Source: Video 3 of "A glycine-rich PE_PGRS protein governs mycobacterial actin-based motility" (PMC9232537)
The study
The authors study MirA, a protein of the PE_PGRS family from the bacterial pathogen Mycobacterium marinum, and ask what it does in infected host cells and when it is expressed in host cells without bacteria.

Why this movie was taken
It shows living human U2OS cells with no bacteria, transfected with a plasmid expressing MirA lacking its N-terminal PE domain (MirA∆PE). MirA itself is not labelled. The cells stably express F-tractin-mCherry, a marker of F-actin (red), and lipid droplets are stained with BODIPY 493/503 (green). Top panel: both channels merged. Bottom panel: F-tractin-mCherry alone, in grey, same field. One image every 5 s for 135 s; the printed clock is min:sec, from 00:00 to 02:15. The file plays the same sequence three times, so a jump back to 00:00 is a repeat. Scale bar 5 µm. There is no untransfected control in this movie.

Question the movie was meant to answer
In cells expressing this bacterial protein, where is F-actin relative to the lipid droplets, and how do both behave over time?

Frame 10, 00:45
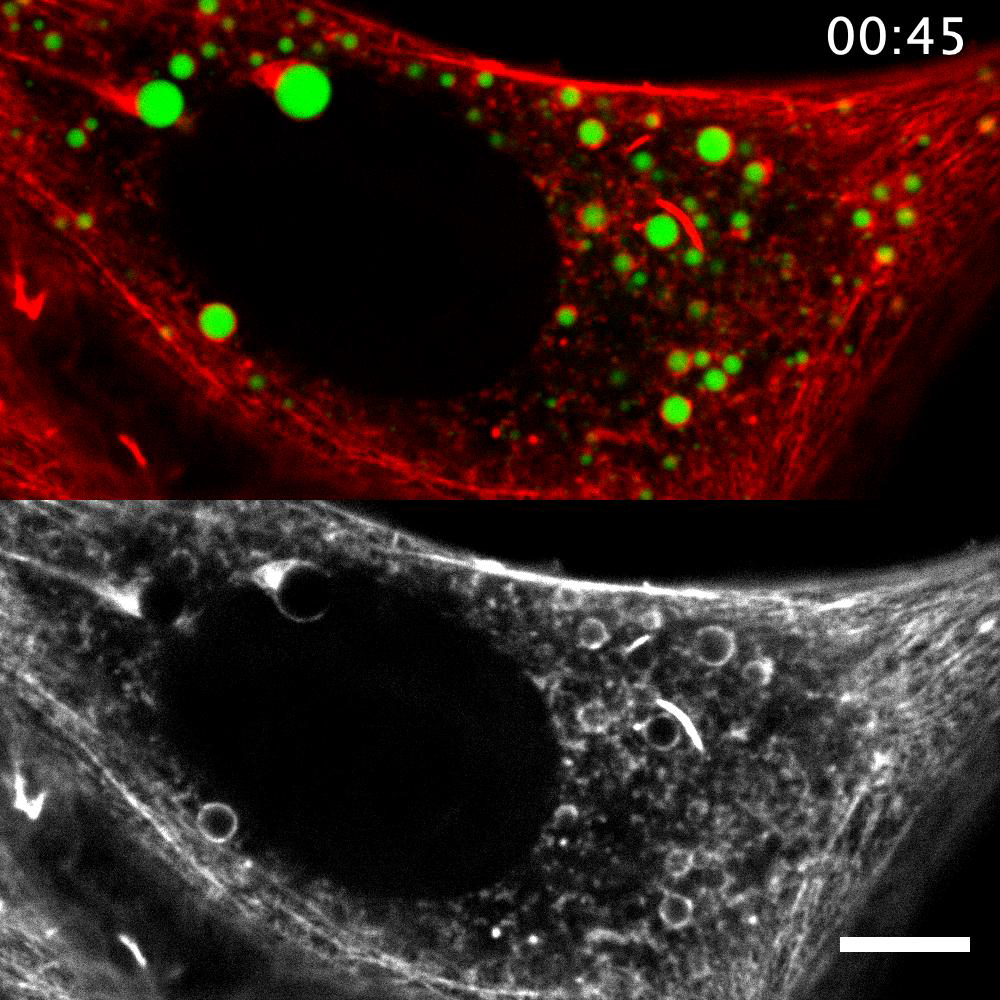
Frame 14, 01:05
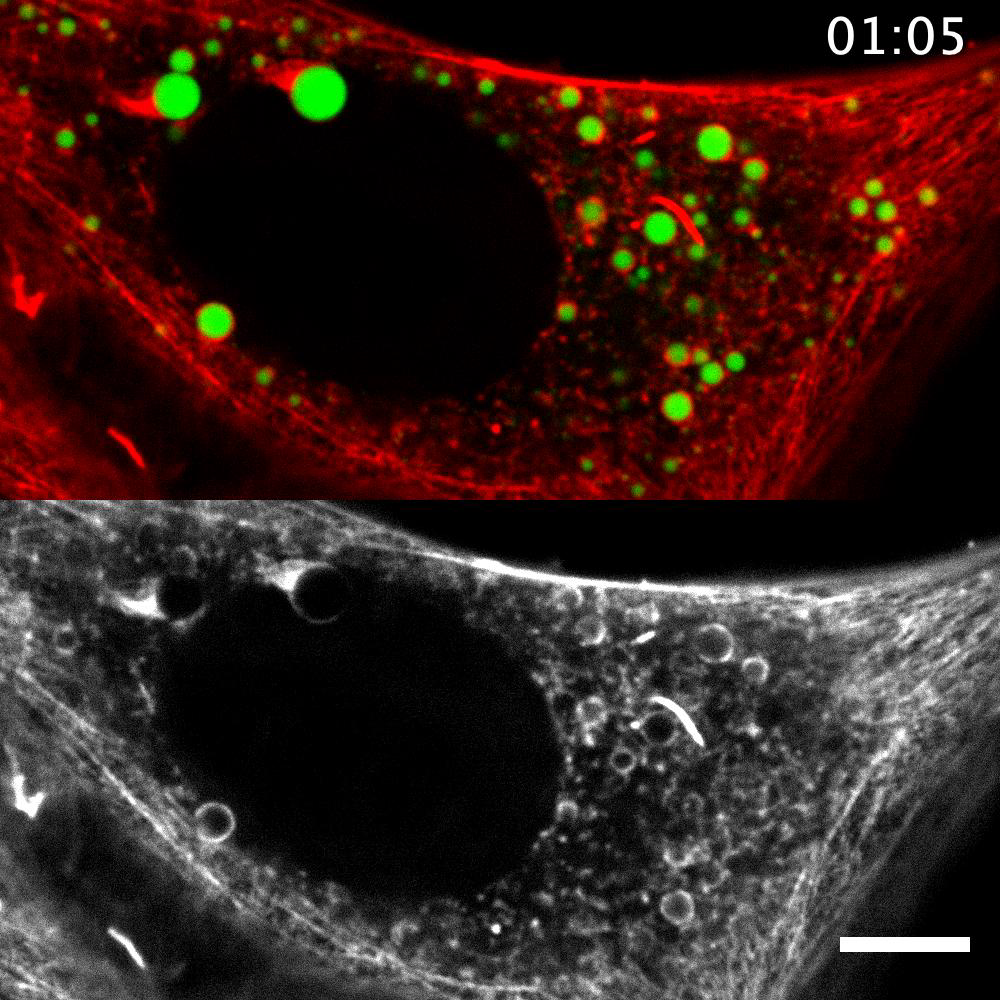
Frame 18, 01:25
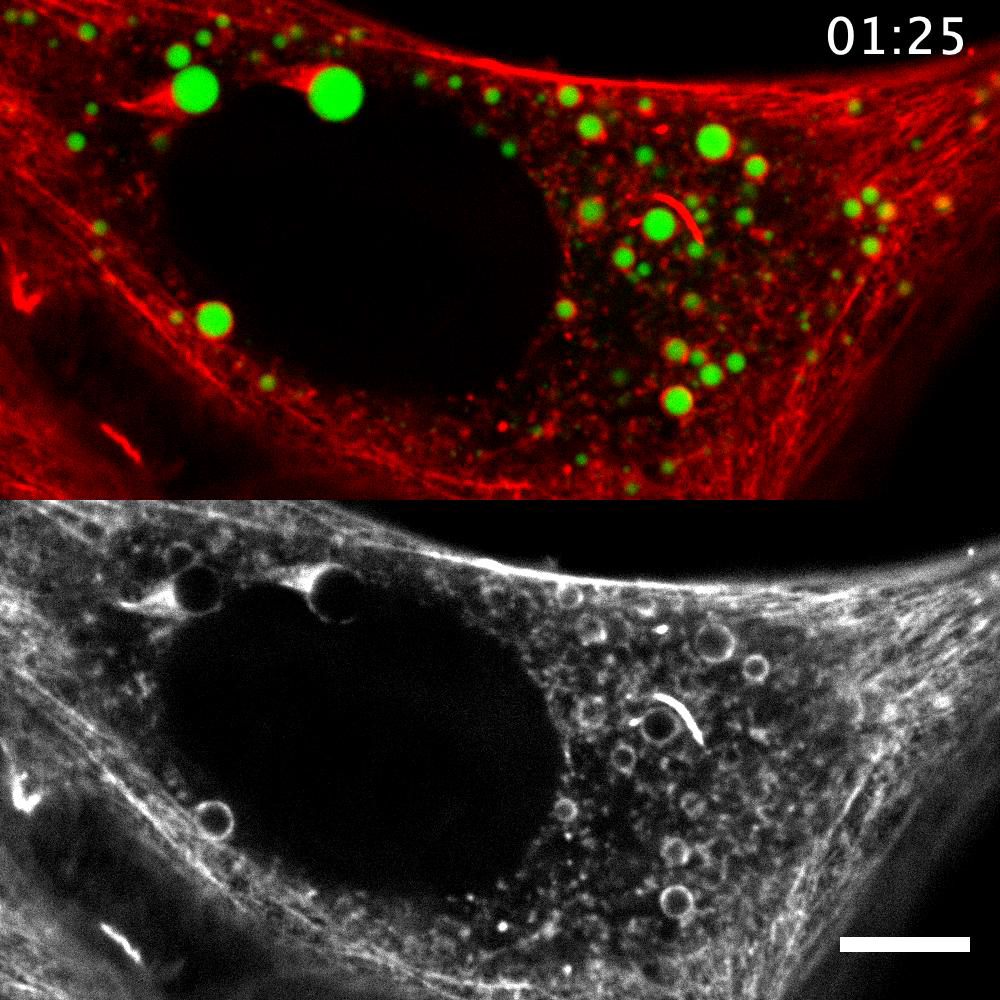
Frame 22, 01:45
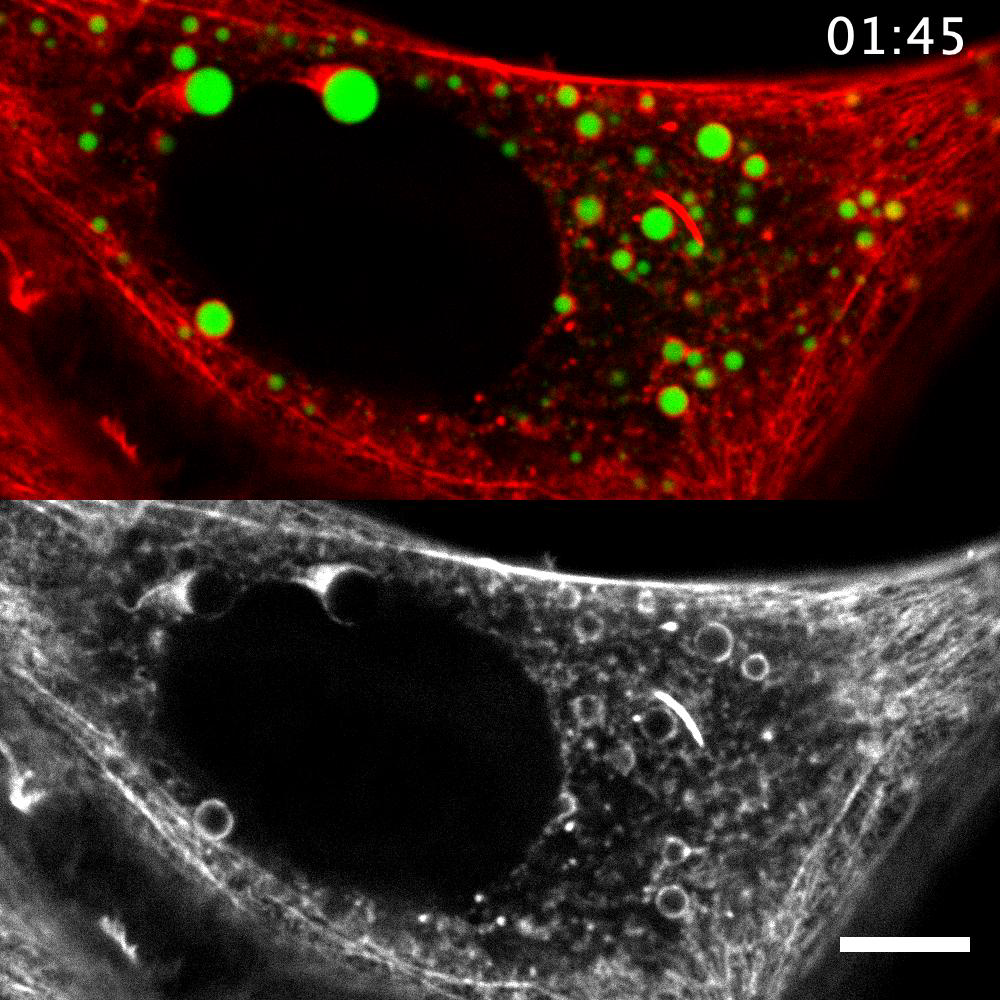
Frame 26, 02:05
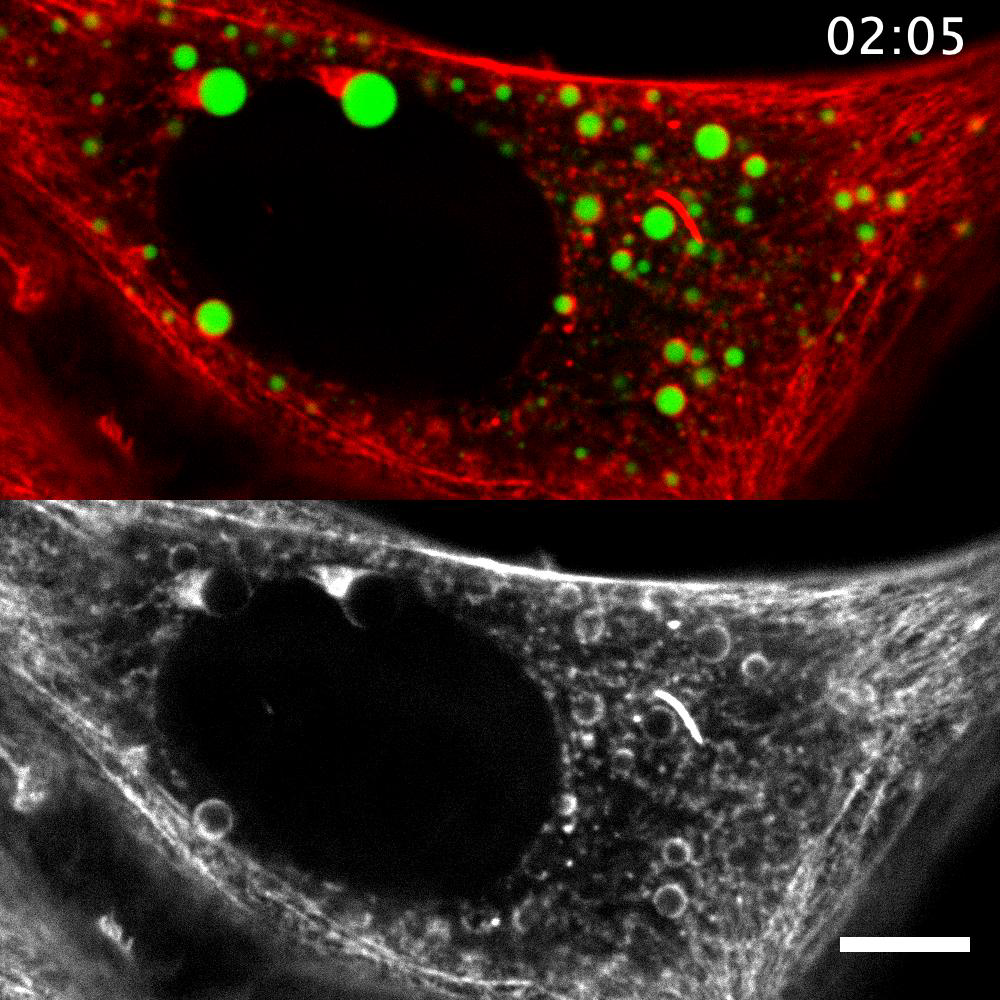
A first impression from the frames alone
The two tailed droplets keep an almost fixed separation for the last 90 s. The centre-to-centre distance falls from roughly 7 µm at 00:00 to about 5.4 µm at 00:45. It then stays within about 0.2 µm of that to 02:15, while each droplet advances more than 2 µm. The rear droplet slowed and the front one sped up over the same period. Independent comet tails could share a speed set by the same actin supply, but such a constant gap also suggests mechanical coupling through the nucleus, the cytoskeleton or the front droplet's tail, or a local flow along the nuclear edge. Neighbours moving the other way argue against a broad flow. The notes reported similar speeds but not the fixed spacing.

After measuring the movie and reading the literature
Steady droplet gap shows no detectable tight coupling
In one cell, one pair of large fat droplets pushed along the nucleus by actin tails stayed about 5.5 micrometres apart for 90 seconds, but when one hesitated the other did not, so a tight link is unlikely, although a weak one cannot be excluded.

The decisive test, stopping one droplet and watching the other, was not done in this movie, and the case is one pair in one cell. Within that limit, no tight coupling was detected.

In this cell, which expresses MirA∆PE, two large lipid droplets with actin tails move the same way along the upper edge of the nucleus. Their spacing is as the first reader described: centres close from 7.09 to 5.53 µm in 45 s, then stay at 5.49 ± 0.10 µm for 90 s while each advances about 2.8 µm. The file repeats one 28-frame sequence.

If one droplet pushed or tethered the other, a hesitation should pass between them. At zero lag it does not: late speeds along the joining line correlate at 0.11 (95% CI -0.38 to 0.55), and when the rear slows at 95-115 s the front continues and the gap opens by 0.29 µm. Given the two mean speeds, 97% of random re-orderings of the steps give an even steadier gap. The test would usually detect a half-shared fluctuation, but often miss a 30% share.

Several results go against plain independence. The mean speeds match within 3%, and chance gives so steady a gap only 11-20% of the time for 10-20% spread in mean speed. The rear correlates with the front 10 s earlier, 0.45-0.58, although this is the best of nine lags in 18 steps. So weak or delayed coupling stays open, at about 22% in all and about 15% through the nucleus.

Why the speeds matched is inferred. The rear starts near 4.9 µm/min and slows as it reaches the fitted nuclear outline, at roughly 40 s, when the gap stops closing. Similar resistance at the nuclear margin could explain this, but distance and time change together, and the front sped up from 1.1 to 1.9 µm/min while already indenting the nucleus, which shared contact alone does not explain.

In Movie 1, one chosen tandem pair on the nuclear edge kept its spacing for 75 s and then closed by about 15%, with speed correlation -0.30. It shows that plateaus can end; hand-track error and selection limit it.

The source paper, as far as read, reports single-droplet velocity, mean 13 µm/min, and efficiency, not pairs. Lipid droplets that indent nuclei (PMC10120019) and actin supply that sets bead speed (PMC10152149) are known. What is new is a description of one pair, of modest interest.

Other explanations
(1) Weak, delayed or slow coupling, for example through the nucleus: about 22%. For: matched mean speeds, the uncorrected 10 s lag correlation, and a lobe-like dark nuclear region between the droplets from about 65 s. Against: nothing in zero-lag fluctuations. A share of 30% or less is not excluded. The whole-movie speed correlation of -0.70 reflects opposite trends before the plateau and does not separate the rivals.
(2) Tight tether or push, by nucleus, front tail or cytoskeleton: about 5%. Against: the front ignores the rear's stall, and a 50% share would have shown.
(3) Local flow or nuclear rotation: about 5%. Against: a droplet on the opposite nuclear side moves about 0.3 µm in all, and the nuclear outline's centroid wanders within about 7 px. Rotation and flow right at the upper edge were not marked or measured.
(4) Drift, focus or repeat artefact: about 3%. Fitted radii change little (22.5-23.2 and 26.1-26.8 px).

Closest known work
Nearest opened: PMC9232537 (source, passages and Figs 3-4). Same: MirA-driven lipid droplets with tails. Differs: single-object velocity only. Left as new: the description of one tandem pair with a 90 s plateau and no zero-lag correlation, a small addition.
PMC10120019 (opened, passages): lipid droplets indent hepatocyte nuclei, and nuclear membrane is squeezed between large droplets. Differs: no actin-propelled tandem motion in the passages read.
PMC10152149 (opened, passages): actin-comet beads whose speed falls as a limited monomer pool is used. Same: a shared supply can set speed. Differs: purified system, no pair spacing in the passages read.
PMC2738636, PMC3281059, PMC2699634 (search results only, not opened): leads on propulsion and speed. Limited searches for coupled or tandem comets found no matching report.

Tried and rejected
Threshold tracking of the rear droplet fused with a small neighbour in frames 12-16 (area jump); disc fits replaced it. Whole-field registration gave shifts up to 6 px that the near-stationary droplet does not share, so it was not applied. Nuclear-lobe apex tracking leaks before about 75 s; its forward shift is not used as proof. Automatic reading of coloured tracks in Movie 1 failed; heads were taken from overlay differences guided by eye. The 10 s lag correlation is reported as counter-evidence, but not as a finding, because it was the best of many. The ellipse nuclear outline is approximate: it puts the front droplet 2.1-2.3 µm inside, more than its 2.0 µm diameter, so absolute distances, including the 40 s contact time, are rough.

